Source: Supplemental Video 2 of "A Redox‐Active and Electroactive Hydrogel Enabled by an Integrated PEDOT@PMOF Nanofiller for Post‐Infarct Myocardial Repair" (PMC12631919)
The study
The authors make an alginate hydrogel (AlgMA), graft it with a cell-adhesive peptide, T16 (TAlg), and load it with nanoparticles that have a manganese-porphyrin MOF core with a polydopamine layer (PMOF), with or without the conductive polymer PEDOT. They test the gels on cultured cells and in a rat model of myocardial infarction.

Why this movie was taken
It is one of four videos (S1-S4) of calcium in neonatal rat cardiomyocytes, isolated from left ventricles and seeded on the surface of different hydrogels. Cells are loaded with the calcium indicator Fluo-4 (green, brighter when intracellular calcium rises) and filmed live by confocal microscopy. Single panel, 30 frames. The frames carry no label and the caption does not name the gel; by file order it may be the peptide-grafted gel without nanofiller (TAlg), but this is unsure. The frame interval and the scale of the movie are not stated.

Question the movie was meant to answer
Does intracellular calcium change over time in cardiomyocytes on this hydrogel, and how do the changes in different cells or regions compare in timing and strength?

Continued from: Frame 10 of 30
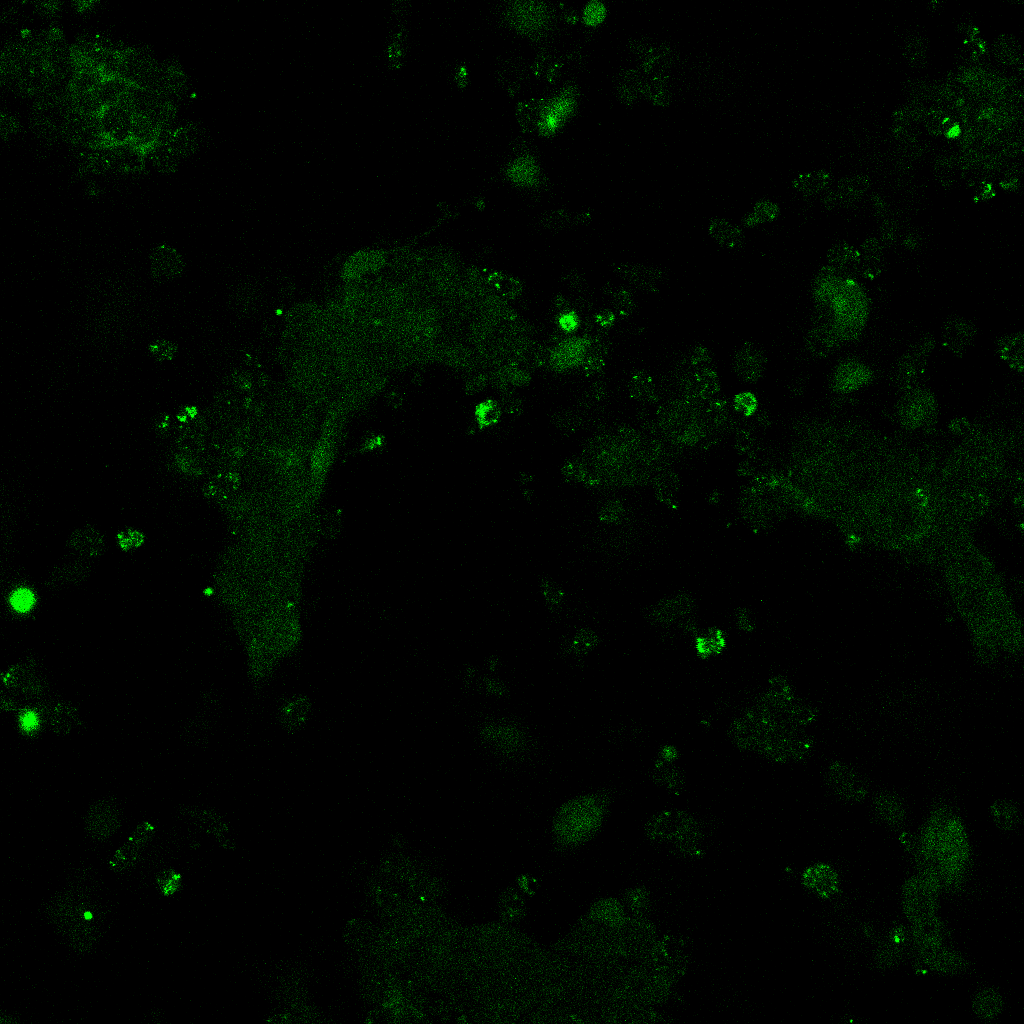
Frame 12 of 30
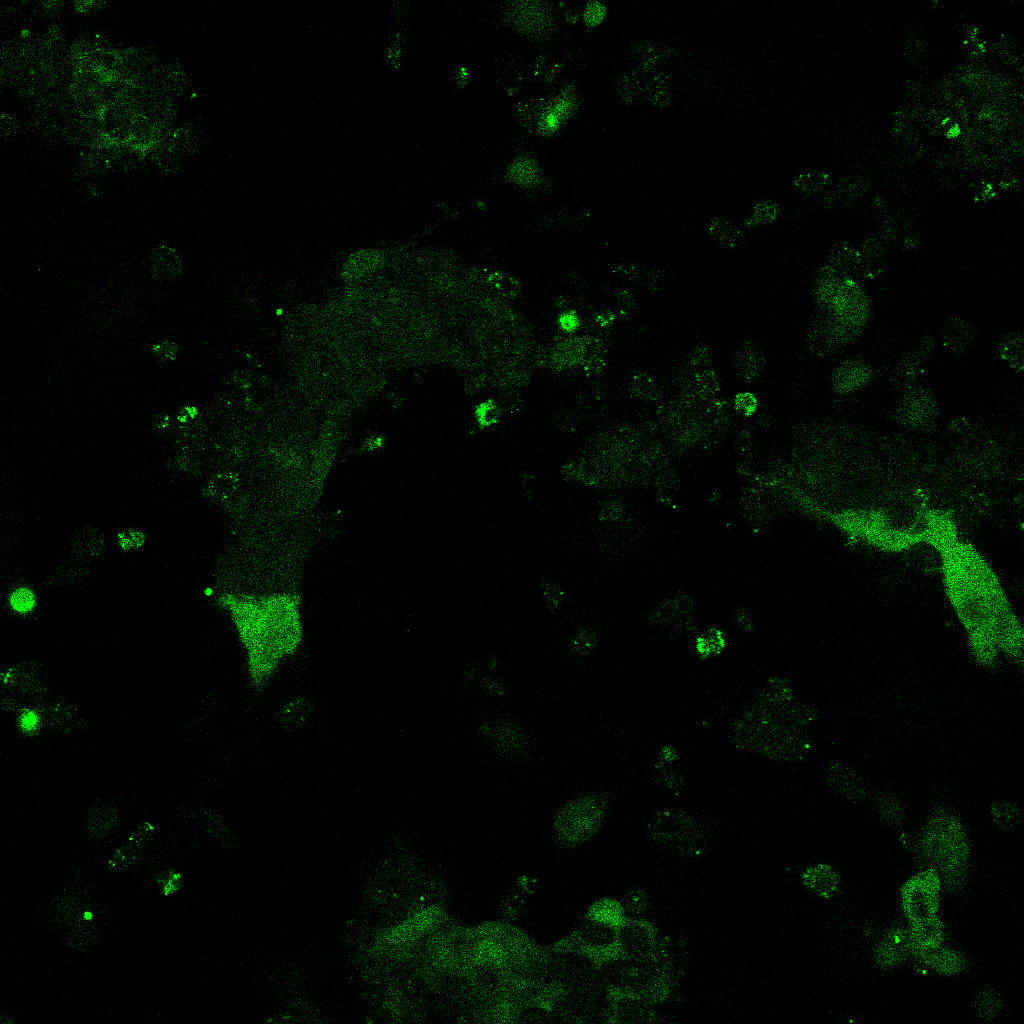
The culture ends its quiet spell with a new beat that recruits all the main groups within one frame. Fluo-4 falls slightly further first, so SERCA and sodium-calcium exchange were probably still lowering diastolic calcium; then it jumps in the arch's tip, the lower branched patch, the bottom patch and the small cluster. This common restart again favours one shared rhythm. The bottom patch is less bright than in the last round, as expected if the scan reached it later in the transient.

The sharp, level borders return at new places, again fitting a beat caught mid-scan. On that reading the branched patch leads the arch by just under a tenth of a frame, as it did in its first visible beat. A repeated short lead suggests weak coupling, perhaps through thin processes or dim cells, though chance alignment remains possible.

Dark centres reappear in the small cluster and bottom patch as their cytosol brightens, supporting lagging nuclei. The elongated cell above the cluster does not rise, although it was scanned after the beat had begun; it is probably not coupled, or not excitable. The angular cell keeps recovering without joining in.

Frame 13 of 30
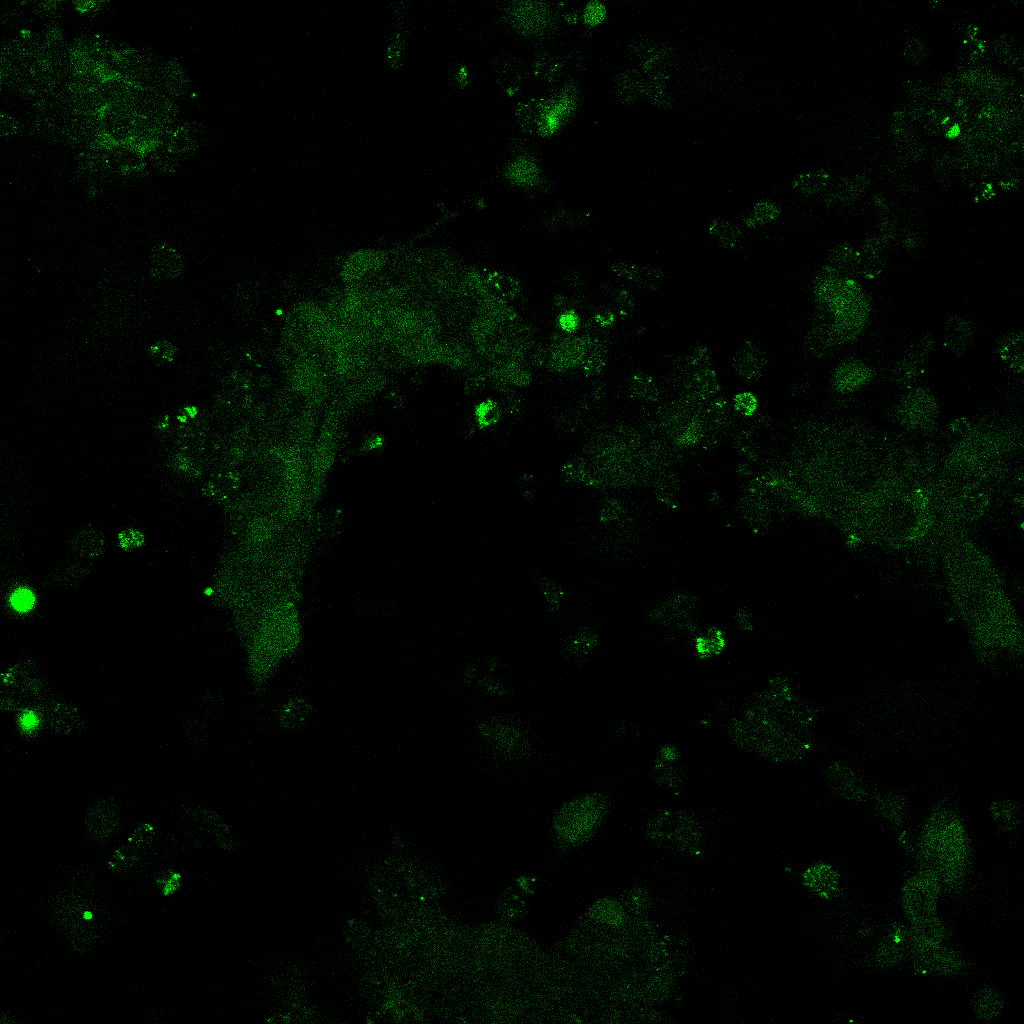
The culture is clearing calcium from the beat it has just fired. Fluo-4 falls in the arch's tip, the lower branched patch, the bottom patch and the small cluster, while the upper arch rises to an even, moderate glow with no sharp border and the upper branched patch rises slightly. This fits the mid-scan reading: those upper cells were recorded just before the last beat and now show its declining calcium, so both groups probably fired throughout.

The tip cell is now the brightest part of the arch, although it was no brighter than the cells around it, relative to rest, during the beat. It still holds nearly twice its resting signal, while the rest of the lower limb and the branched limb have both fallen to within about a third of theirs. The tip cell therefore clears slowly, perhaps through weaker SERCA or sodium-calcium exchange, and the two groups otherwise recover alike.

The dark centres of the small cluster fade again, as expected for lagging nuclei. The elongated cell above holds steady, still taking no part in the beat.

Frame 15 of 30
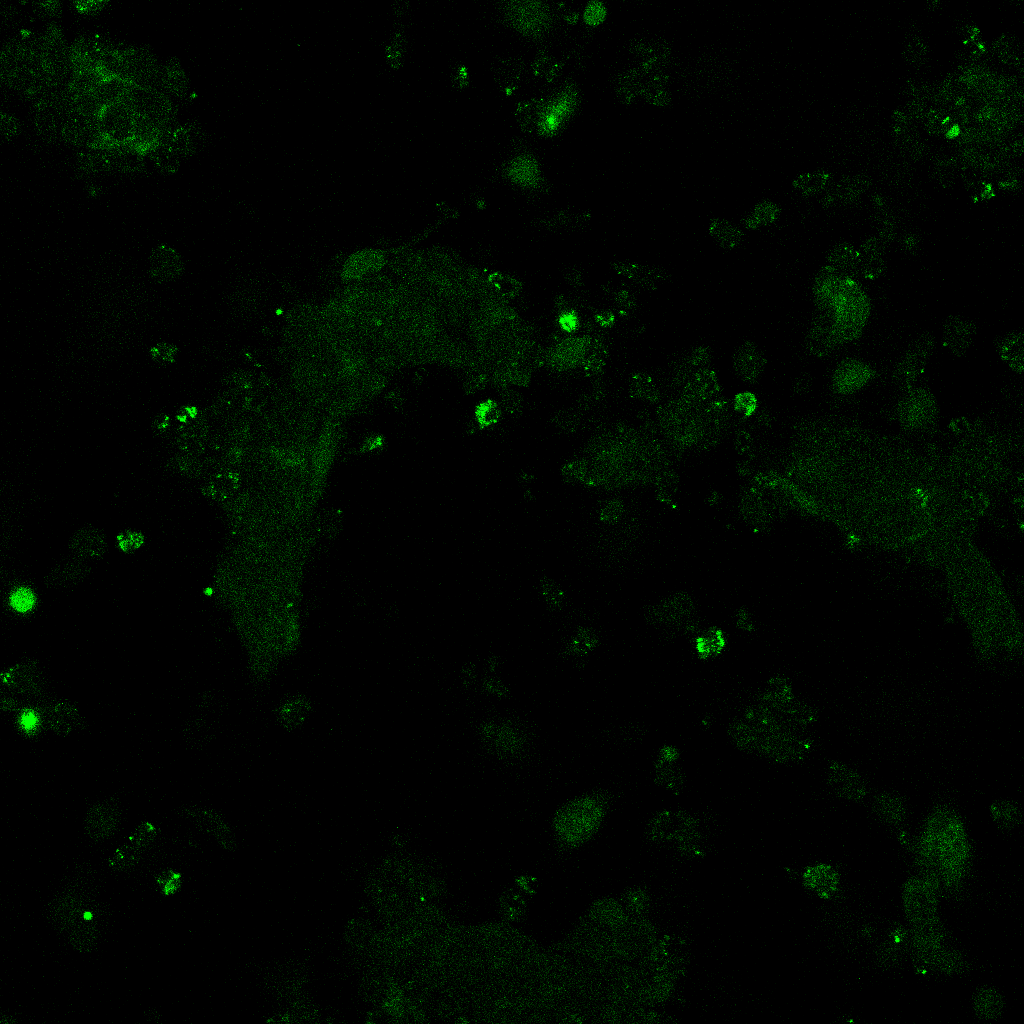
The arch finishes clearing calcium from the last beat, and the main groups return to diastole with no visible new firing. Its Fluo-4 signal drops first along the whole length, then changes little, as expected when SERCA and sodium-calcium exchange bring the cytosol back to rest. The branched and bottom patches were already near their low levels. This beat began mid-scan, so the arch's upper part was next recorded less than a frame after it and still glowed, while the bottom patch had had longer to recover. The arch's later return therefore needs no slower clearance.

The tip cell again fades almost to its neighbours' level, as does a small cell on the bottom patch that had stood out, so their extra brightness was mostly lingering transient calcium. By contrast, an oval cell on the arch's outer crest stays bright as the cells beneath it dim. It probably holds more dye or resting calcium and may be poorly coupled. The angular cell has levelled off at a moderate signal, so its long calcium rise appears to have largely reversed.

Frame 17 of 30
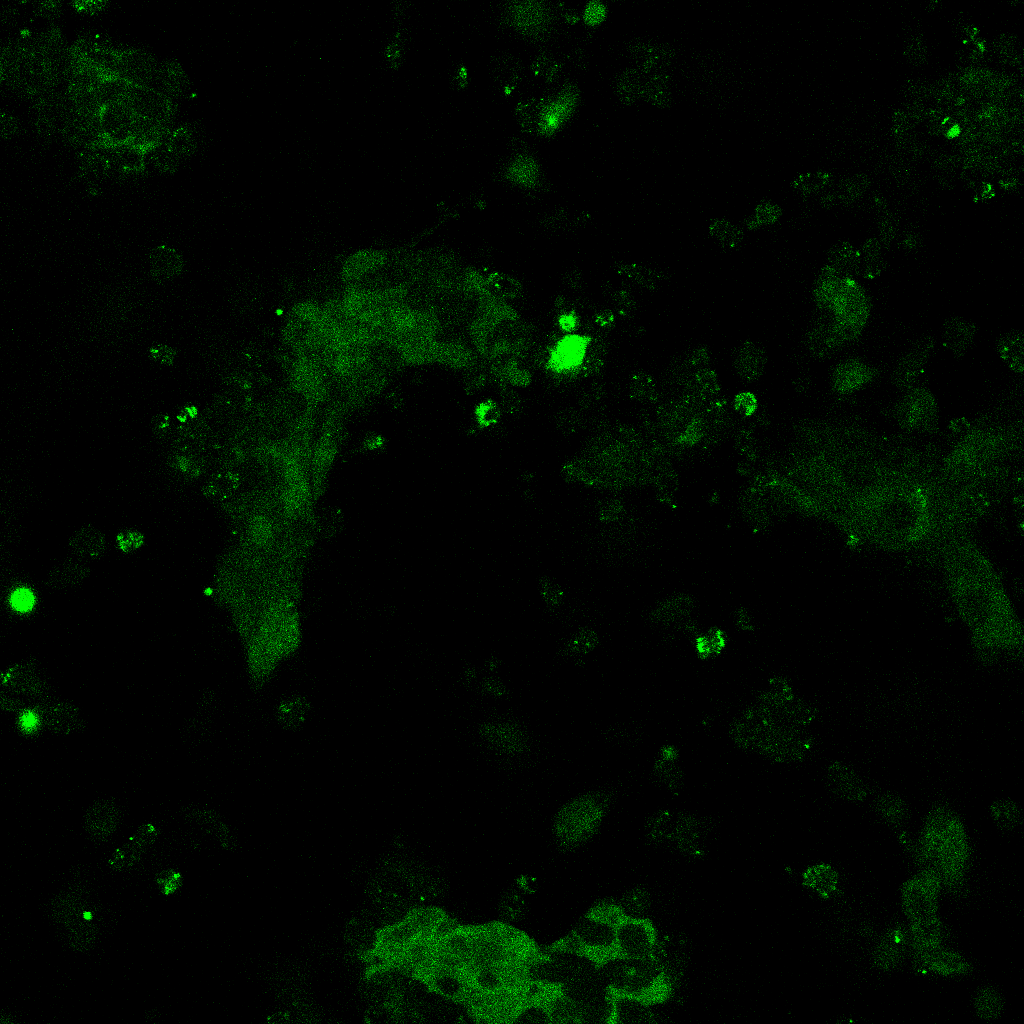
The culture fires another round in nearly the same order as its second: the bottom patch and small cluster light up first, and the arch and branched patch show moderate and weak Fluo-4 rises one frame later. A shared beat that began below the arch in the scan explains this, so the repeat does not prove a pacemaker in the lower groups. The bottom patch has then fired again: it is brighter than a frame ago, except along its upper edge, where the scan apparently met it just before the new onset. The small cluster's ringed cells have dimmed, but its lowest cell is lit, so the cluster probably follows the bottom patch after a short delay.

The angular cell jumps again from moderate to near-saturating signal, so it is excitable and recovers between rare, large, slow transients. Both of its rises fall in an interval when the arch fired, yet it ignored the beats between. Occasional triggering by its neighbours and a slow rhythm of its own both remain possible.

Part of the arch's inner strip brightened before the rest of the arch, then blended in, which points to local calcium release there.

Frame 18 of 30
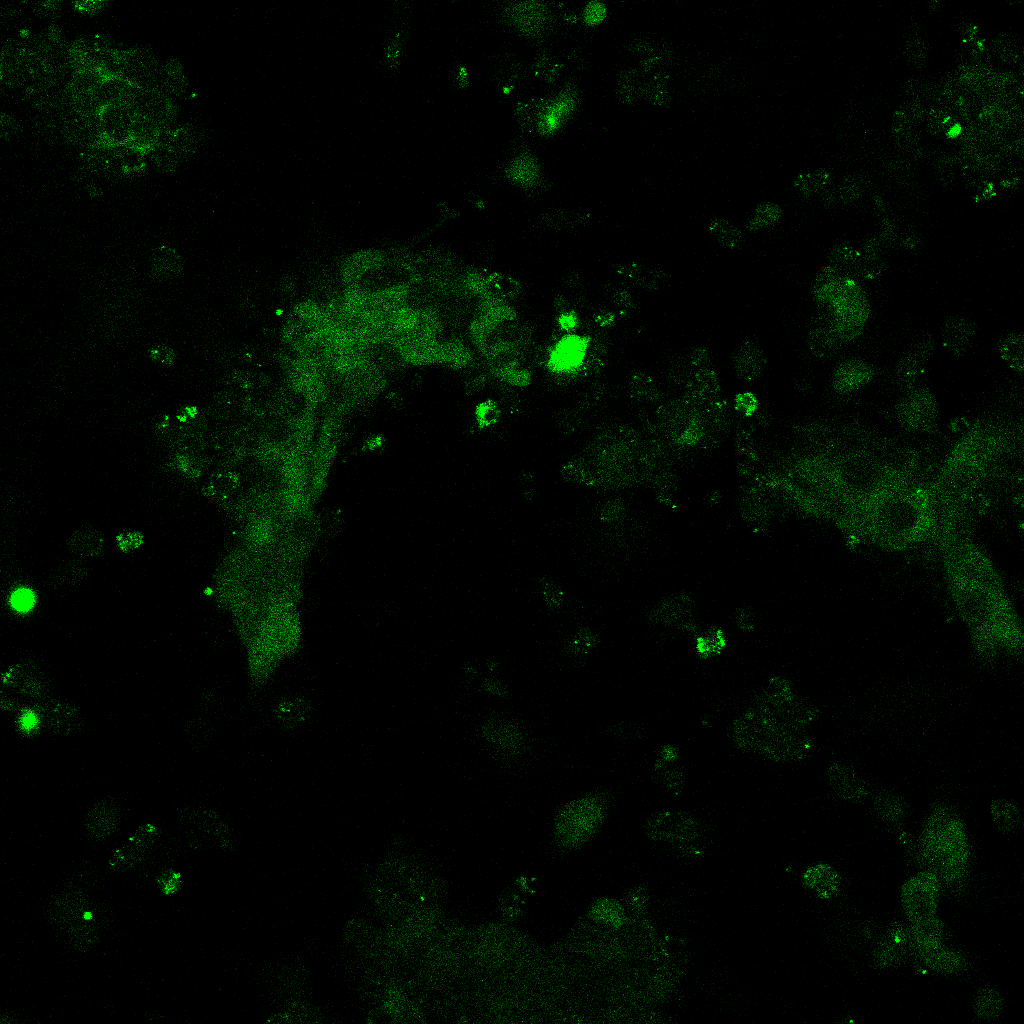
The arch and branched patch have fired again about one frame after their previous beat, while the bottom patch and its ringed neighbours return to rest. Fluo-4 rises modestly in both upper groups, and dark centres sharpen in the upper arch and branched patch. If these are nuclei lagging the cytosol, the release is recent, so slow clearance cannot explain the arch's continued glow.

One shared beat explains both changes: the bottom patch was caught firing at the very end of the last downward scan, the arch soon afterwards at the start of this one, and the bottom patch again only after SERCA and sodium-calcium exchange had cleared it. The arch is brighter than a frame ago, as expected when less time has passed since the beat. So two beats came in quick succession, and the lower groups need not lead, though a separate arch beat remains possible.

One small cell at the bottom patch's edge stays brighter, again suggesting slower clearance. The angular cell remains near saturation through this second beat, following its own slow transient.

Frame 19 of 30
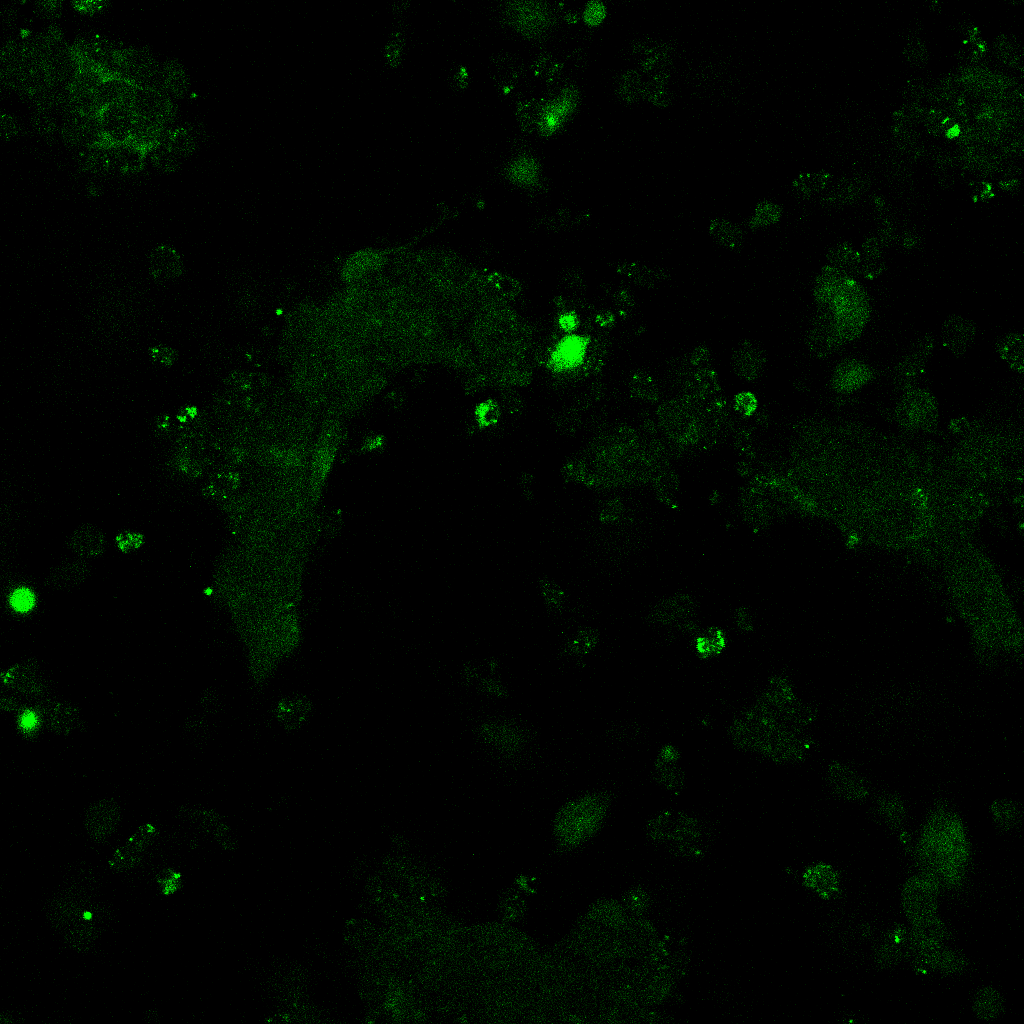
The arch and branched patch clear the calcium from their latest beat together, so all the main groups are now back in diastole. Fluo-4 falls along the whole arch to a low, nearly even level and drops to rest in the branched patch too, while the bottom patch stays low. The small cluster's ringed cells also dim. The arch's dark centres vanish as its cytosol dims, again fitting nuclei whose calcium lags the transient.

The arch loses nearly all of a recent release within one interval, probably through SERCA and sodium-calcium exchange. This is about as fast as the bottom patch's earlier return, so the two patches seem to clear calcium alike and to differ only in when the scan meets them. The oval crest cell stays bright, still suggesting more dye or resting calcium. Part of the inner strip also stands out again at rest, so slow clearance, thickness or loading may add to local release there.

The angular cell keeps a near-saturated core, so its long transient outlasts the arch's beats.

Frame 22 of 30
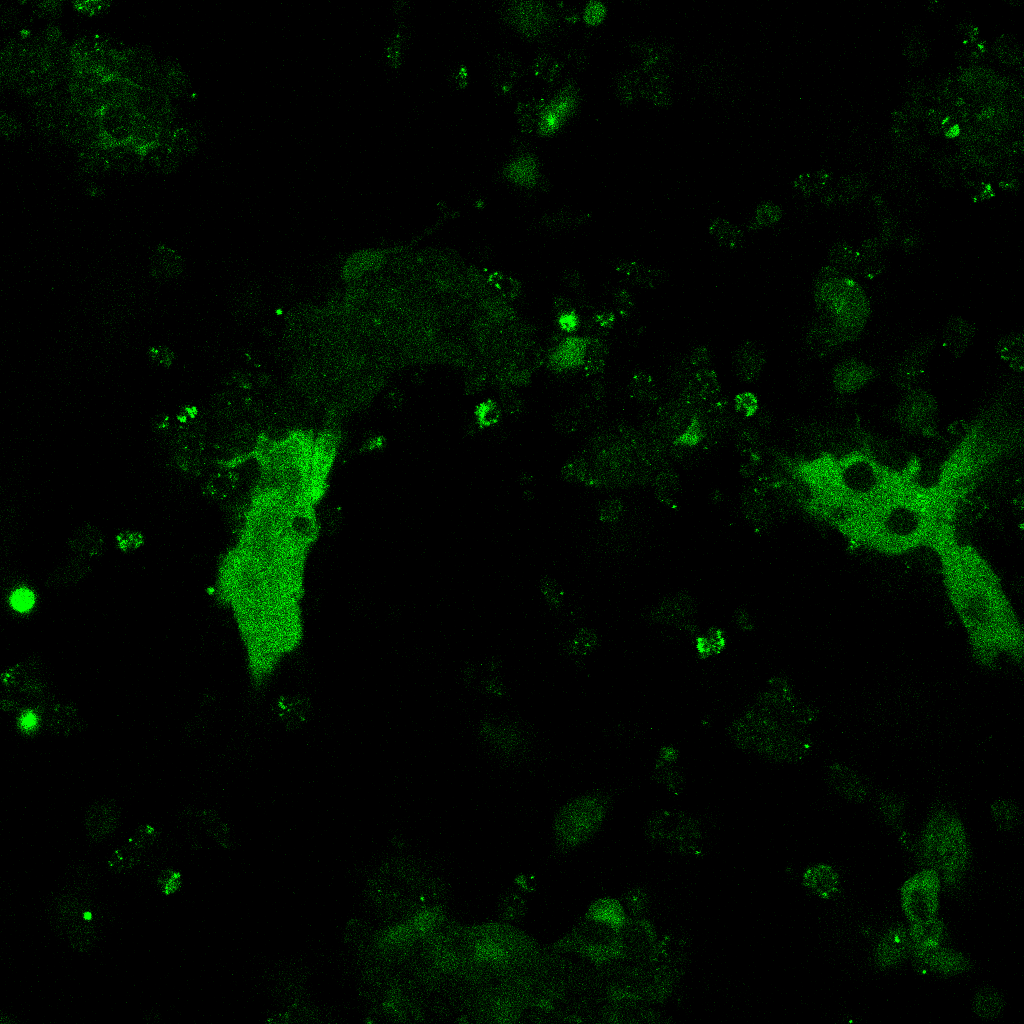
The culture ends its diastole with another beat that again recruits all the main groups in one frame. Fluo-4 jumps in the arch's lower limb and the branched patch, and rises more weakly in the bottom patch and the small cluster's ringed cells, which the scan reached later. The onset is nearly level in the two upper groups, and a small cell lying between them lights up at the same height. It also brightened with the arch in earlier rounds, so it belongs to the beating culture and may be part of a bridge of coupled cells, though most of its neighbours stay dim.

Part of the arch's inner strip brightened just before this beat, as it did before the first and fourth rounds but not the second or third. It then fires with the arch. Local store release there may help trigger some beats, but an independent strip rhythm is also possible.

The angular cell falls from near saturation to a moderate signal as the arch fires. Both its transients lasted about five frames, which suggests a repeatable slow cycle of release and removal rather than damage.

